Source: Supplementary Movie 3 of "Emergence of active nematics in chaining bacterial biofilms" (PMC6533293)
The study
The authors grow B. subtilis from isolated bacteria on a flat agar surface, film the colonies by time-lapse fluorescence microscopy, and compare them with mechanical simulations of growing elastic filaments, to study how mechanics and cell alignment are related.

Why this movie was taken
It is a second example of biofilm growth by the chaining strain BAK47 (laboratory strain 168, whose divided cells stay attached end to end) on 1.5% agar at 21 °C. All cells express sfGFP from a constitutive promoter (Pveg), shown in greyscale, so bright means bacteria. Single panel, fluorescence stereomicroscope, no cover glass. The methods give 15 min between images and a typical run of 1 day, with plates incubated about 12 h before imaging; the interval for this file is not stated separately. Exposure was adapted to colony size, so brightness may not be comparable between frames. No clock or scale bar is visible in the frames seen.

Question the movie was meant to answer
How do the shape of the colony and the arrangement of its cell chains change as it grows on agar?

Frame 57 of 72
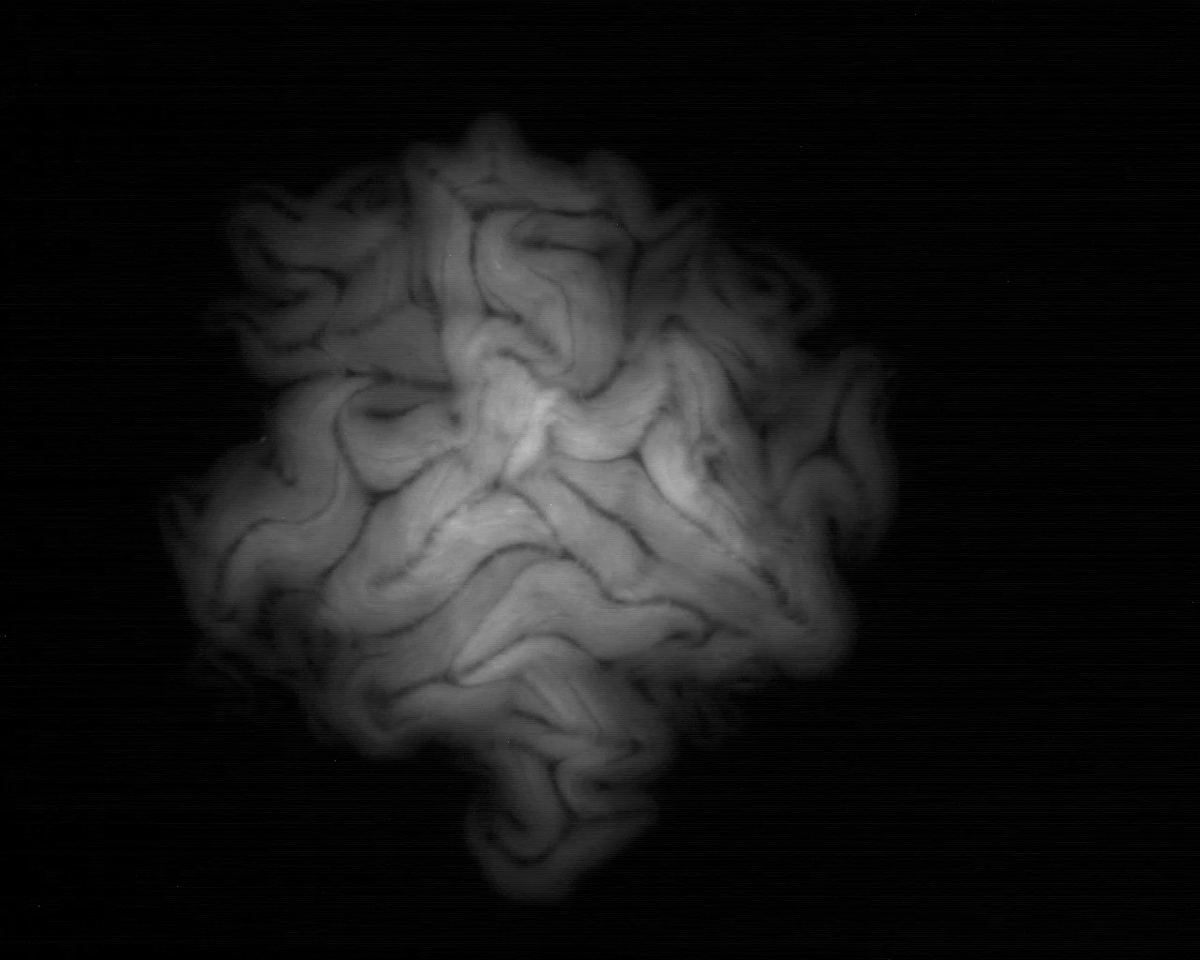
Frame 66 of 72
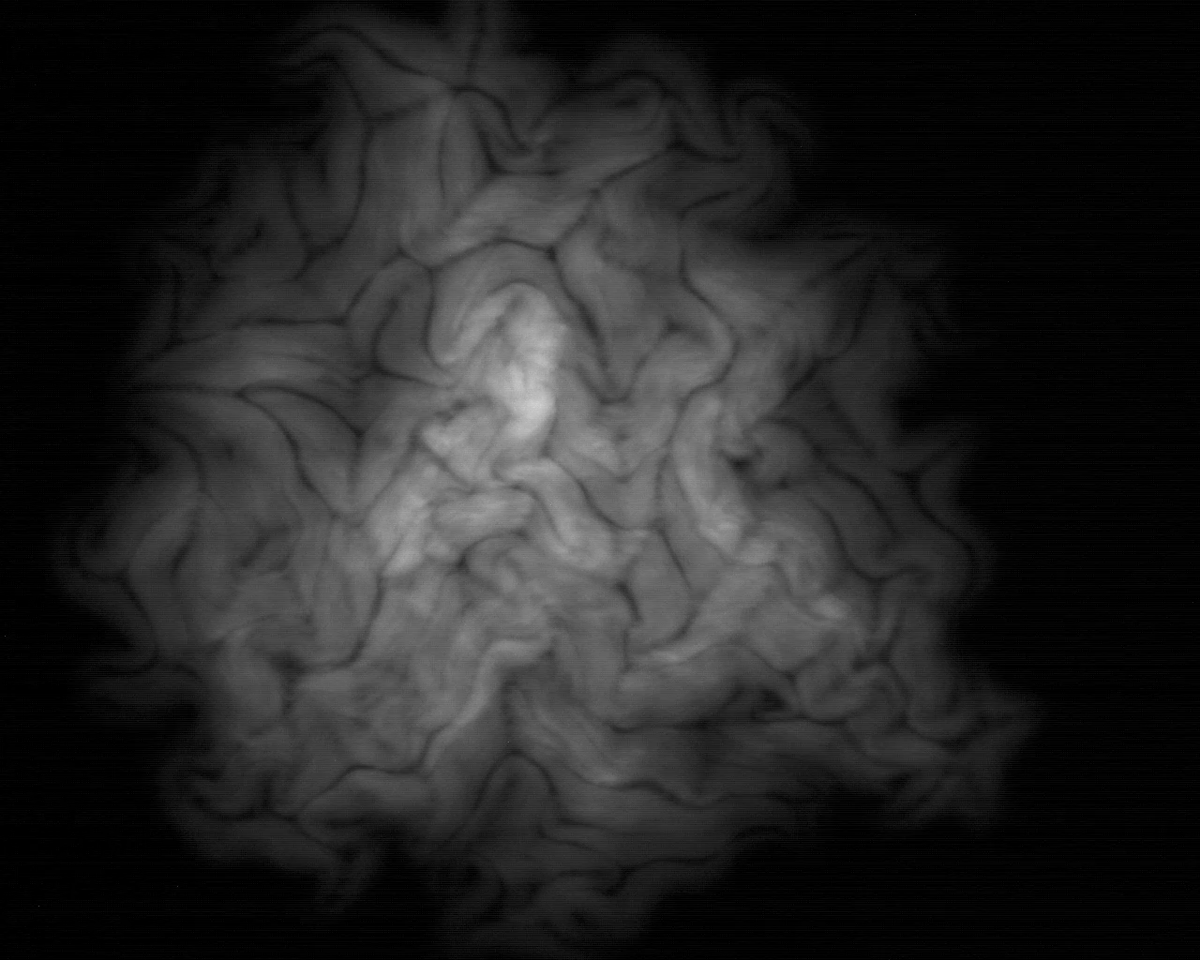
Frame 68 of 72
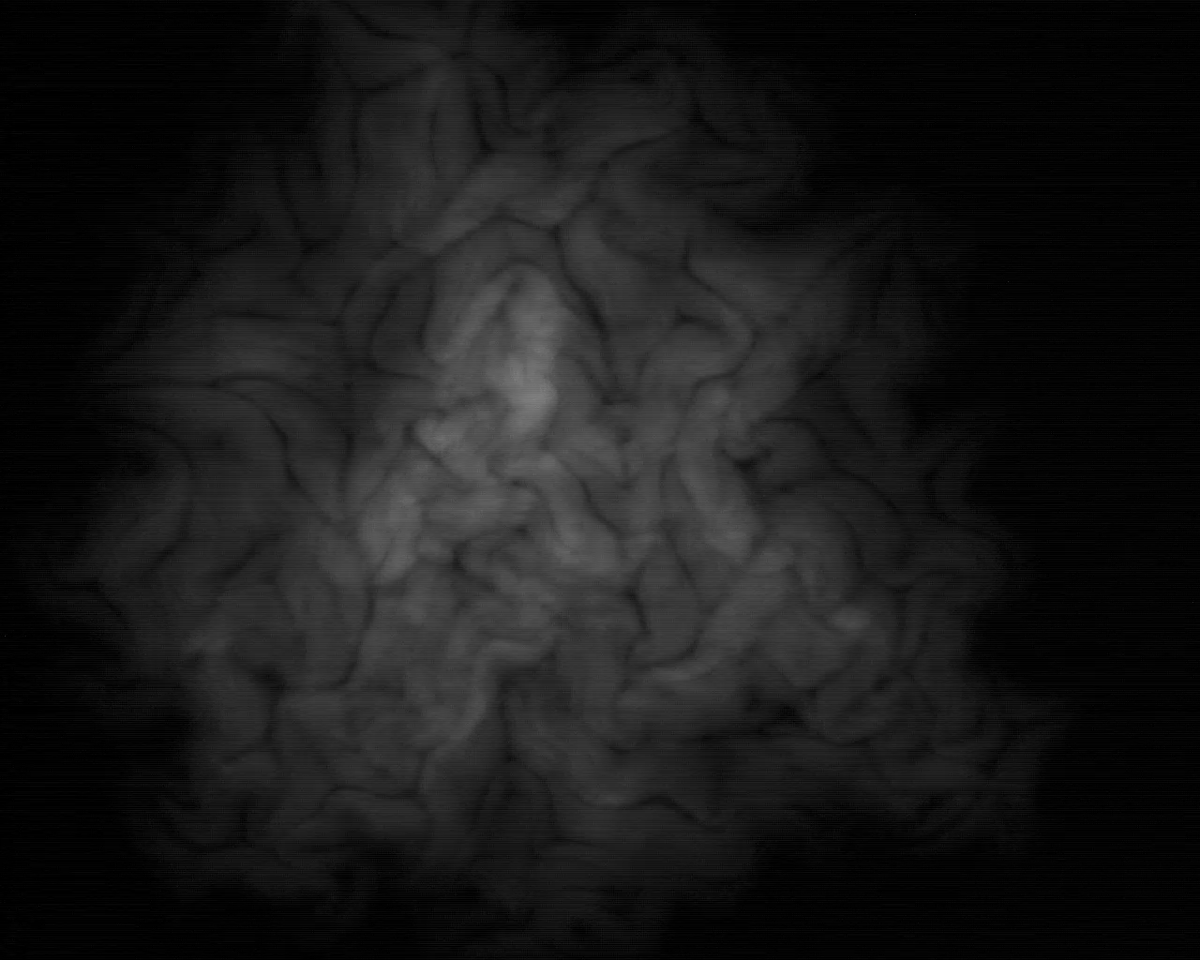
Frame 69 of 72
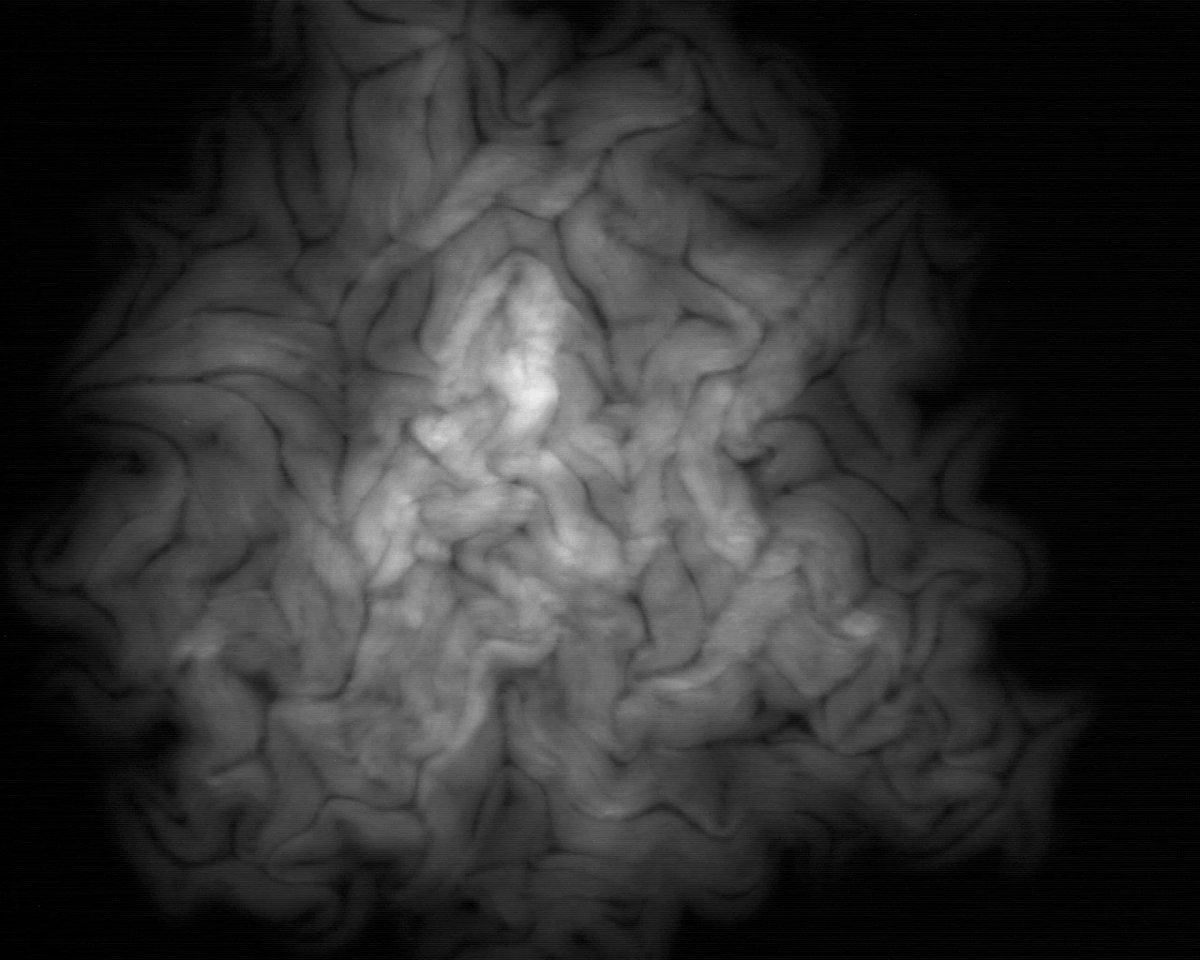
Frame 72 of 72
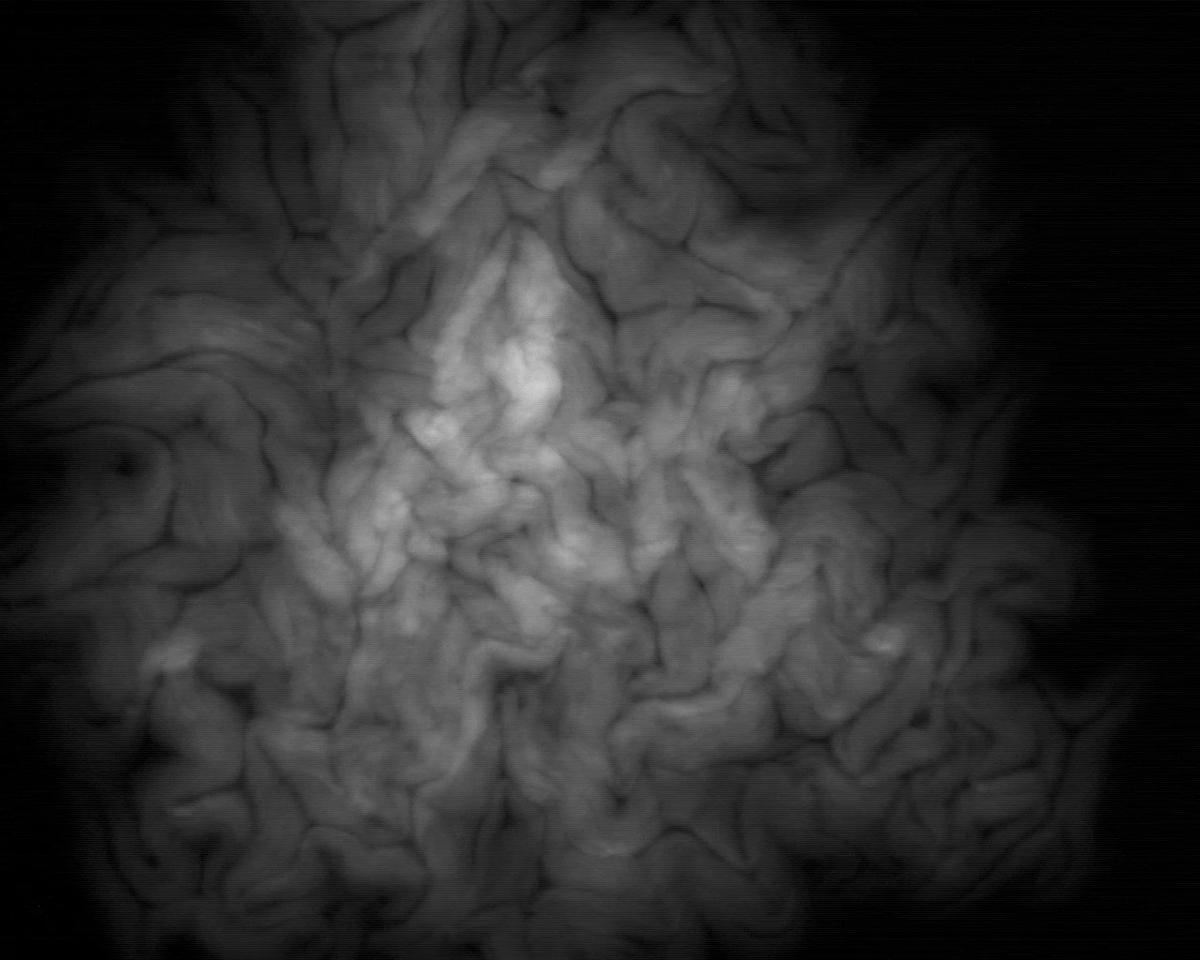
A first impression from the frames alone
Crumpling breaks out in one region of the interior. The nested waves below the core are smooth and bounded by crisp seams in frames 57-59. By frames 63-65 the same region has short irregular folds and faded seams, while bundles on the opposite side stay broad with sharp seams. A defocus blur or exposure change should affect both sides more alike. A local threshold is possible: aligned bundles confined on all sides might switch from in-plane bending to buckling out of plane or spilling over seams. The background does not explain why it begins here, but this region lies behind the tongue that had recently kinked and stalled into an S-shape, so blocked outflow could be the trigger.

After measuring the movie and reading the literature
Ordered bundles crumple below a colony's centre
In one growing colony of chained bacteria, parallel bundles just below the centre broke up into irregular folds more than on the opposite side, but other patches also lost order, and we found no sign that blocked flow behind a slowed outgrowth caused it.

What could not be tested comes first. There is no focus stack, no second colony filmed past this size and no outgrowth removal, and fold spacing was not measured. Everything below concerns one colony.

A chaining B. subtilis colony grows as elastic bundles that fold. By frame 57 the region below the core holds broad, nested, wavy bundles with crisp dark seams. The first reader saw them crumple by frames 63-65 while the opposite side stayed smooth, and suspected a stalled tongue.

The loss of order is real. On material followed by optical flow, alignment below the core falls from 0.70 to 0.46 by frame 63 and 0.37 by 67; opposite it goes 0.65, 0.63, 0.54. The difference holds at four smoothing scales. Blur raises the measure, gain leaves it unchanged and both edges stay equally sharp, so focus and exposure are unlikely causes. Close-ups show kinking bundles and broken seams.

It is not unique. All 12 angular bins matched for high starting order lose order; the wedge below the core falls most (0.80 to 0.35 by frame 67), but it also started highest. An upper-left bin is level with it at frames 62-64, and two come close by frame 72. Equal six-frame falls occurred earlier elsewhere. Seams fade more at lower right than below. In Movie 2 one of six sectors lost 0.25 without visible crumpling.

The proposed trigger failed its test. The tongue slowed without stopping, and raw outward speed in the wedge falls to 1 px/frame. But the core drifts the other way. After correction the wedge speed still declines (7.3 to 4.5), yet is ordinary, and the top slows too. Radial strain rate in the wedge is steady, and none of 12 speed or strain comparisons predicts where order is lost. Area growth matches the opposite side (1.83 vs 1.89). This is a weak test, so a contribution is not excluded.

The likeliest account, inferred, is ordinary: growth outpaces spreading, so confined bundles fold again. The paper supplies this frame: undiminished growth, accumulated stress, chaotic late dynamics and vertical liftoff. Its Fig. 4f seems to show this colony just before the event; the uneven order loss is not reported. Out-of-plane folding is untested, and relative brightness did not rise. Why this patch leads may be chance.

Movie 2 stops at about the size where crumpling begins here, so it is no replicate. The decisive test is z-stacks of several larger colonies, with and without an outgrowth removed.

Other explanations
1. Blocked outflow behind the tongue (first reader), about 10%. Seen for: the tip slowed from 16-18 px/frame (frames 46-50) to 5-13 (56-60); lab-frame outward speed in the wedge fell 5.1 to 1.0 px/frame; drift-corrected speed there still fell 7.3 to 4.5. Seen against: the core drifts upward 2-3 px/frame; the corrected wedge speed is ordinary among 12 sectors and the top also slows (8.1 to 5.6); radial strain rate in the wedge is steady at 0.038-0.045 per frame; 0 of 12 speed or strain tests before or at onset predict order loss across 12 sectors (|rho| <= 0.44, p >= 0.15). Weak test: 12 sectors, 1 colony. The tongue slowed, not stopped.
2. Chance location within general patchy folding, about 40% as the answer to 'why here'; similar falls elsewhere and earlier favour it. Not exclusive with the main account.
3. Second layer hiding intact bundles, about 25% as a contributor: untestable in single-plane widefield.
4. Wave spreading from the core, about 5%: below the core, the 120-180 px ring fell (0.52 at frame 62) before 60-120 px (0.60).
5. Defocus or exposure, about 3%: blur, gain and edge controls speak against.

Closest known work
Nearest opened: PMC6533293 (source). Same: this colony, interior stress, folding, late chaos, liftoff. Left as new: only a measured map and timing of uneven order loss in this 1 colony.
PMC4403855 (opened by search terms): bundles of chained B. subtilis fold into loops at the edge; differs in not concerning interior crumpling.
Abstract openings only, not opened: PMC6180060 (E. coli colony as active nematic with microdomains; confined monolayer), PMC13506060 (chains buckling in a liquid crystal), PMC11754464 (defects, stress and layers in Myxococcus). Eight searches found no paper on one-sided crumpling behind a slowed outgrowth.

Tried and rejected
Seam-area fraction at a fixed threshold was near zero everywhere. The fixed-scale fine-texture index fell, so it did not capture shorter folds. Lab-frame outward speed seemed to support blocked outflow until core drift was removed. Brightness as a thickness proxy gave no signal, and exposure varies. My first draft wrongly said seams fade as much lower left as below (they fade 10% against 24%) and understated order loss in the upper-left bins; both are corrected.

